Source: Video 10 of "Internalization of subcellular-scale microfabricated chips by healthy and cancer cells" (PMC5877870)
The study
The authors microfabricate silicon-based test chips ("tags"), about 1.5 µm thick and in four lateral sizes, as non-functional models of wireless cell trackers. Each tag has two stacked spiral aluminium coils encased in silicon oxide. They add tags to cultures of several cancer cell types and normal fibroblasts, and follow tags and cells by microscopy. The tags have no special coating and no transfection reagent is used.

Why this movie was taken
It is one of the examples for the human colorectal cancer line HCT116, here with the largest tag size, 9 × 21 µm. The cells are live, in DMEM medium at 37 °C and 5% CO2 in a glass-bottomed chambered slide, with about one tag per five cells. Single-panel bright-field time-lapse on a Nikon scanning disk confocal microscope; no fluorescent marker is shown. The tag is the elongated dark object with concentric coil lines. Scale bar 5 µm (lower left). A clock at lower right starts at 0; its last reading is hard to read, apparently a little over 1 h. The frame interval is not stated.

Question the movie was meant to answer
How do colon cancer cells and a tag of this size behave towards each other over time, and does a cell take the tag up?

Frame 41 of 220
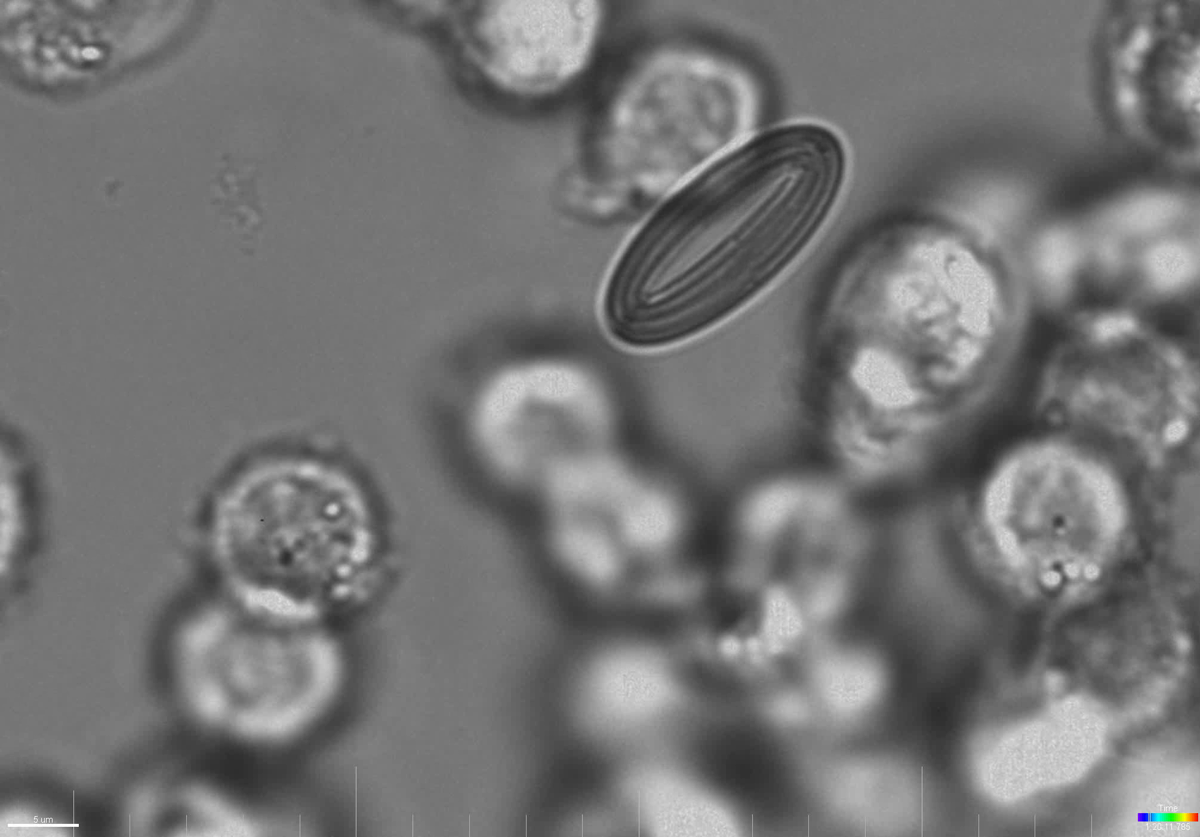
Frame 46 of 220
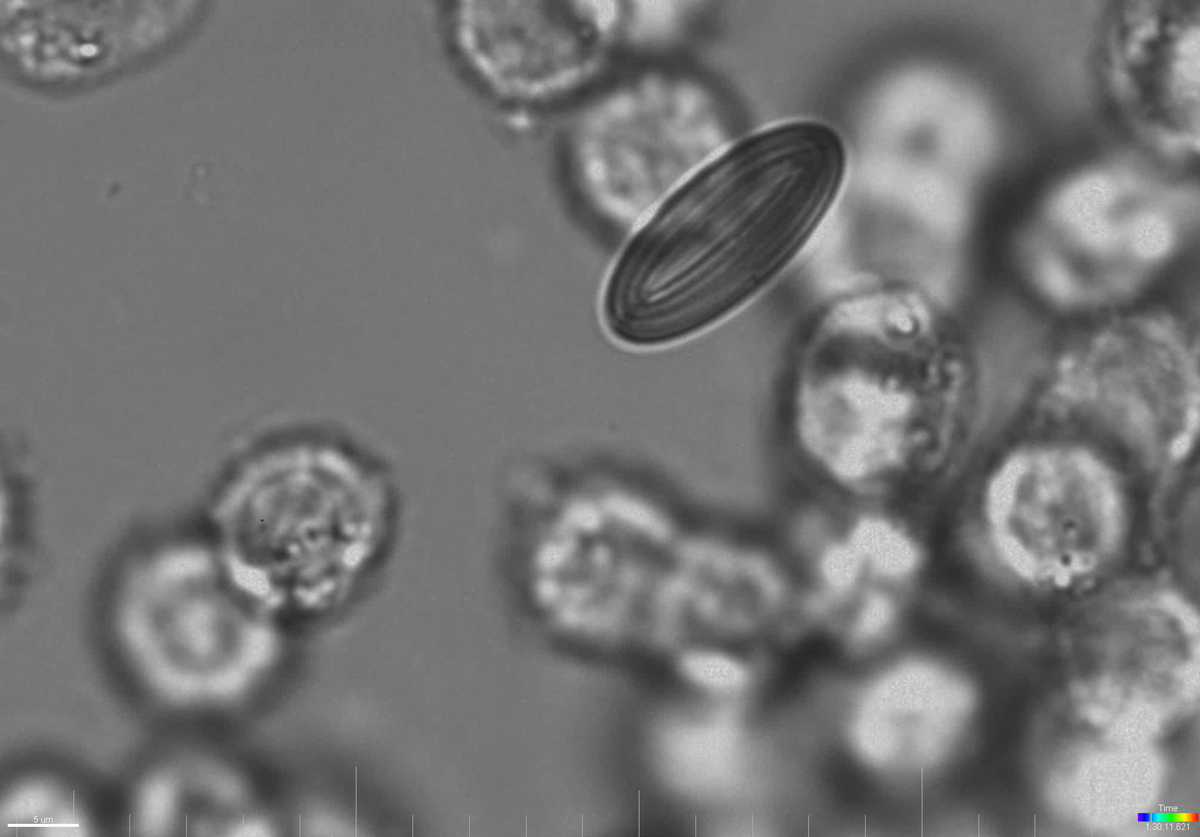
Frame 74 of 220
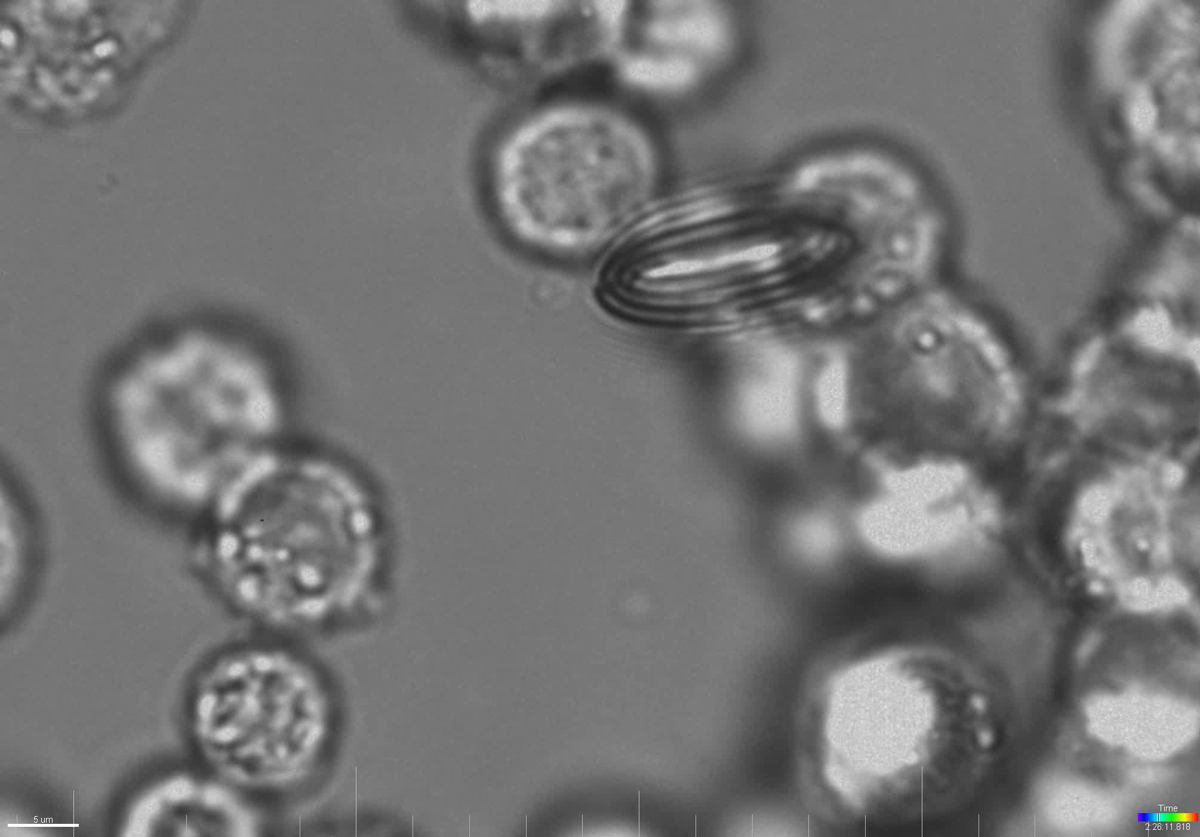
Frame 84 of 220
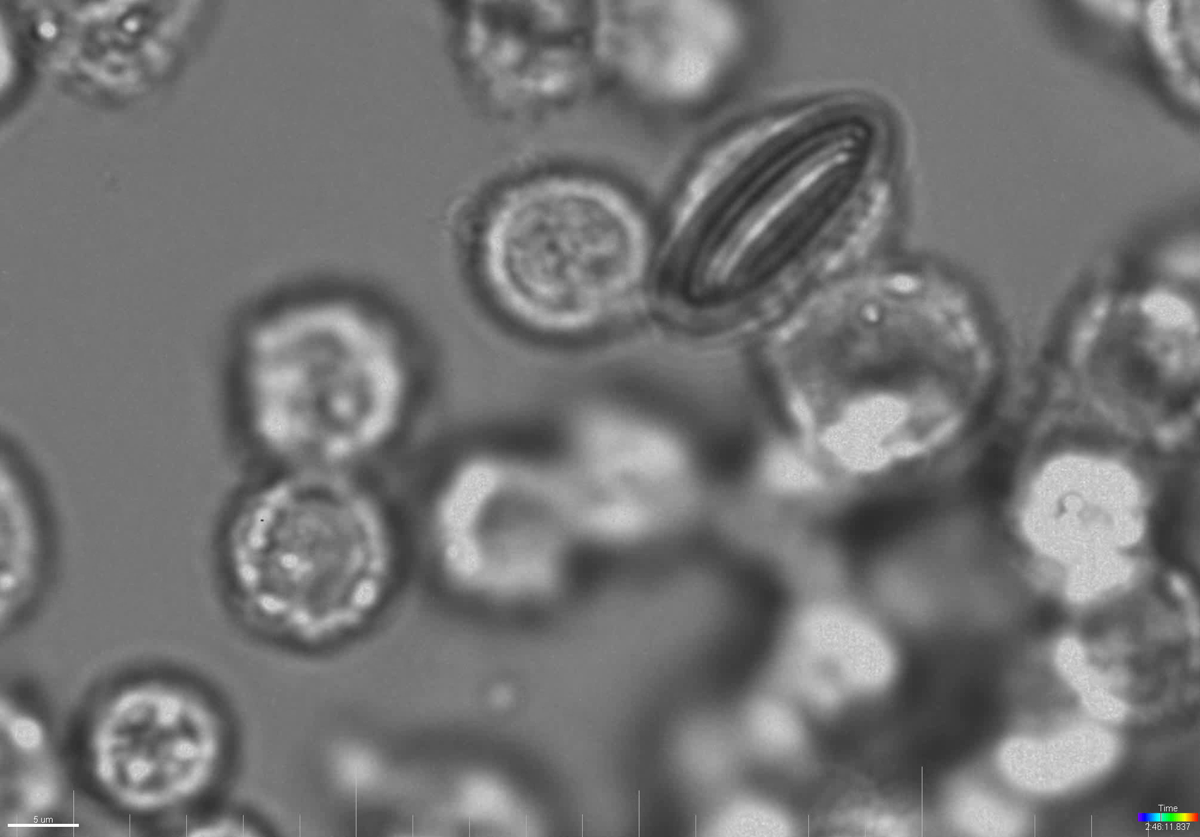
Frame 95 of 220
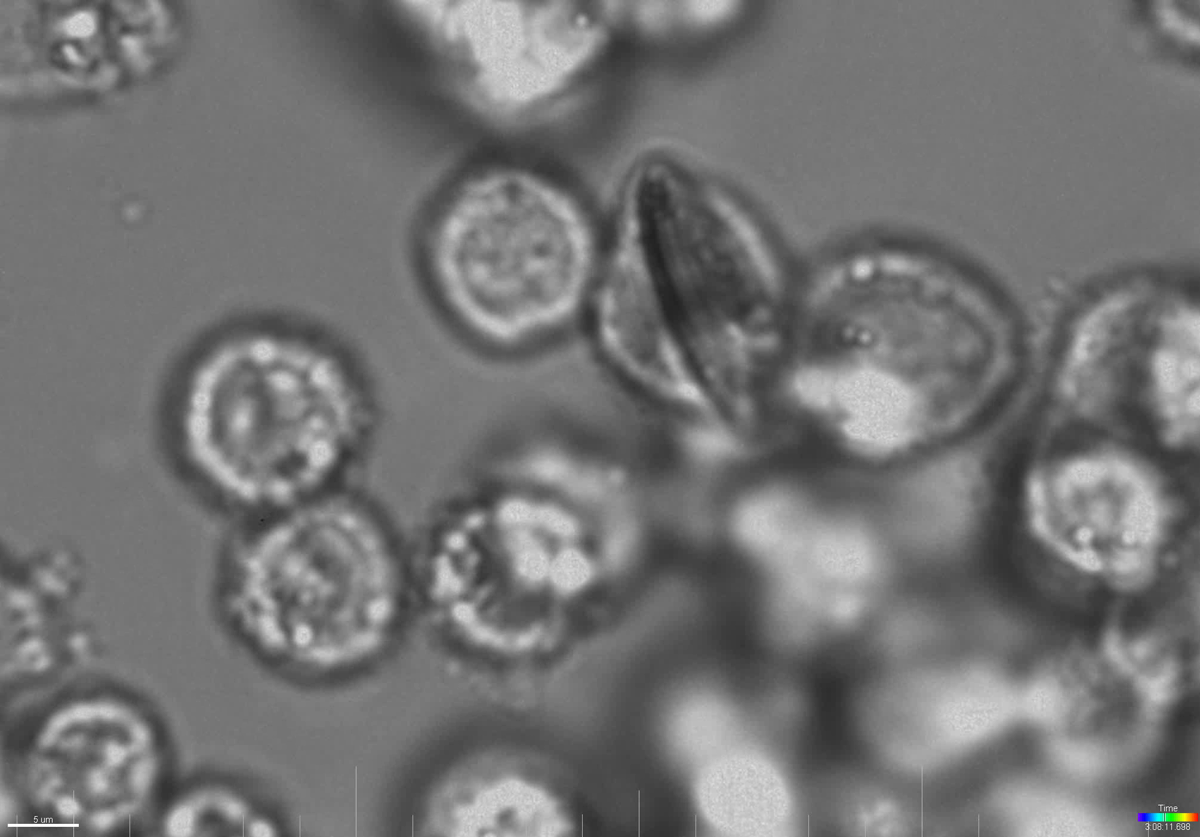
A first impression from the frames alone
Uptake follows contact with the tag's tip and lifting of that end; long contact with its flat flank does not lead to uptake. Seen: one round cell touches the long flank on and off from about frame 26 to beyond frame 74 and never spreads on the tag. Members of the arriving pair also sit against the flank (frames 57-63) without wrapping it. Only when a cell lies over the far end and that end tilts and swings (frames 69-76) does an outline advance along the tag, enclosing the coils by frame 84. Known: for elongated particles, local curvature at first contact can decide whether a phagocyte engulfs or merely spreads. Inference: a pointed end, lifted off the glass so that both faces are exposed, may be the permissive entry geometry even for a non-professional epithelial cell. The capturing cell could instead simply be more adhesive, so cell identity and contact site are confounded here.

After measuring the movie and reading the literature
One chip uptake; tip-first rule not supported
In this movie one colon cancer cell wrapped a large flat chip after one chip end was lifted onto it, but in the paper's other colon cancer movie a chip held for hours along its side was also taken in, so the idea that uptake needs contact at the tip is not supported.

The tests that the tip rule needs, many scored encounters with a membrane marker and z-stacks, cannot be run on these movies. This movie offers one capturing cell and one that did not capture.

What the first reader saw of the capture is real. A colon cancer cell sits at the far end of a 21 um chip, that end rises, the chip swings, and a cell outline spreads along it. The far third of the chip loses its flat pattern before the near third at frames 67-69, and an outline surrounds it by frame 84. The chip stays with that cell for hours. The clock gives 2 min per frame, 7 h 18 min in total, so this takes about half an hour.

The contrast with flank contact is weaker. The round neighbour also overlapped the chip's other end at about frames 52-62 without uptake, although that end was not lifted. The pair reached the far end by about frame 46 and lifted it at 50-52, but wrapping followed only some 45 min later. The cells differ too: the capturing pair later spreads, the neighbour stays round.

Across movies, 1 of 3 scorable uptakes began with the end (this one). In S9, the same cell line, the end touched the cell briefly without uptake; the chip then lay along the cell's long side for hours, on edge, and appears inside by about 10.5 h. Long flank contact can thus be followed by uptake. The chip turns at frames 200-240, so which part entered first in S9 is unresolved. In S1, a melanoma cell enclosed a chip that it held by its broad face, but first contact was not filmed. In S6 a breast cancer cell held a chip by end or edge from frame 56 to 110 without prompt uptake.

Lifting is the weaker idea that survives. The chip was raised in 3 of 3 scorable uptakes, with the order seen in 2. Three lifts were not followed promptly by uptake: here at 50-52, in S9 at 31-37, and in S6. Lifting may be only what an adhesive cell does to a loose chip. Cause and mechanism are untested.

S5 Fig panel b of the paper shows this event, without comment on contact site. Tip-first and side-first wrapping with rotation are described for rods on vesicles (PMC11025115), and high-curvature contact has been suggested for silicon chips and macrophages (PMC11388147). Nothing new is established beyond one example already in the paper.

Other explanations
1. The tip is the permissive entry site (about 10%). For: 1 of 1 uptake here; tip-first wrapping exists in other systems; final posture in S9 unresolved. Against: side or face contact preceded uptake in 2 of 3 scorable movies; end or edge contact in S6, frames 56-110, gave no prompt engulfment; the neighbour's contact with the other, unlifted end.
2. Lifting or edge-on posture is what matters, not contact site (about 20%). For: the tag is raised in 3 of 3 scorable uptakes, but the order is seen in only 2 (here and S9), since S1 starts already raised. Against: 3 lifts were not followed by prompt uptake: frames 50-52 here; S9 frames 31-37, width 50 and 71 px, back to 111 at 43; and S6 frames 56-110. The never-touched flat tag in S6 is no test.
3. The tag was covered before tilting, or merely lay on or under the cell at frame 84 (about 15%). For: single focal plane, overlapping cells. Against: no outline beyond the rim at 67-73; cell on both faces edge-on at 90-96.
4. Chance in a single event: cannot be excluded; it limits every reading above.

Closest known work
Nearest opened: PMC11025115 (passages): rods on giant lipid vesicles are engulfed tip-first or side-first; side-first rods rotate from parallel to perpendicular as wrapping proceeds; initial orientation sets the path. Same: elongated object, two contact orientations, rotation during wrapping. Differs: vesicles, passive, smaller rods. What is left as new here: only one example in a colon cancer cell with a 21 um chip, already shown in the paper's S5 Fig; no new rule.
PMC11388147 (passages): silicon microchips and macrophages; suggests first contact at high curvature could aid uptake and calls for single-particle tracking. Differs: macrophages, smaller chips, no contact-site movies.
Not opened: PMC1458772 (Champion and Mitragotri; from memory, local shape at first contact decides engulfment or spreading in macrophages); PMC3215144 (tip recognition and rotation of one-dimensional nanomaterials; title); PMC7279308 (3 um silicon chips in HeLa cells; abstract).

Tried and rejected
First tag correlation and overlay used an ellipse misplaced by about 20-40 px; discarded and repeated with a fitted ellipse checked on overlays. Circle fits for the neighbour are used only for where it touched, checked against the sheets; no contact fraction is claimed. My earlier reading of about 1 h of end contact in S9 was too strong: frames 24-30 show the cell's tip near the tag's lower side and only sampled frame 36 is clearly end contact; corrected. "Broadside entry" in S9 is narrowed to side contact before uptake. Clocks of S1, S2 and S6 were not visible in the corner checked. S2 and S11 viewed, not scored. No repeated frames found by frame differences. Searches were mostly unproductive. Tests needed but not possible: many encounters scored by contact site, membrane dye with z-stacks, tags fixed to the glass.

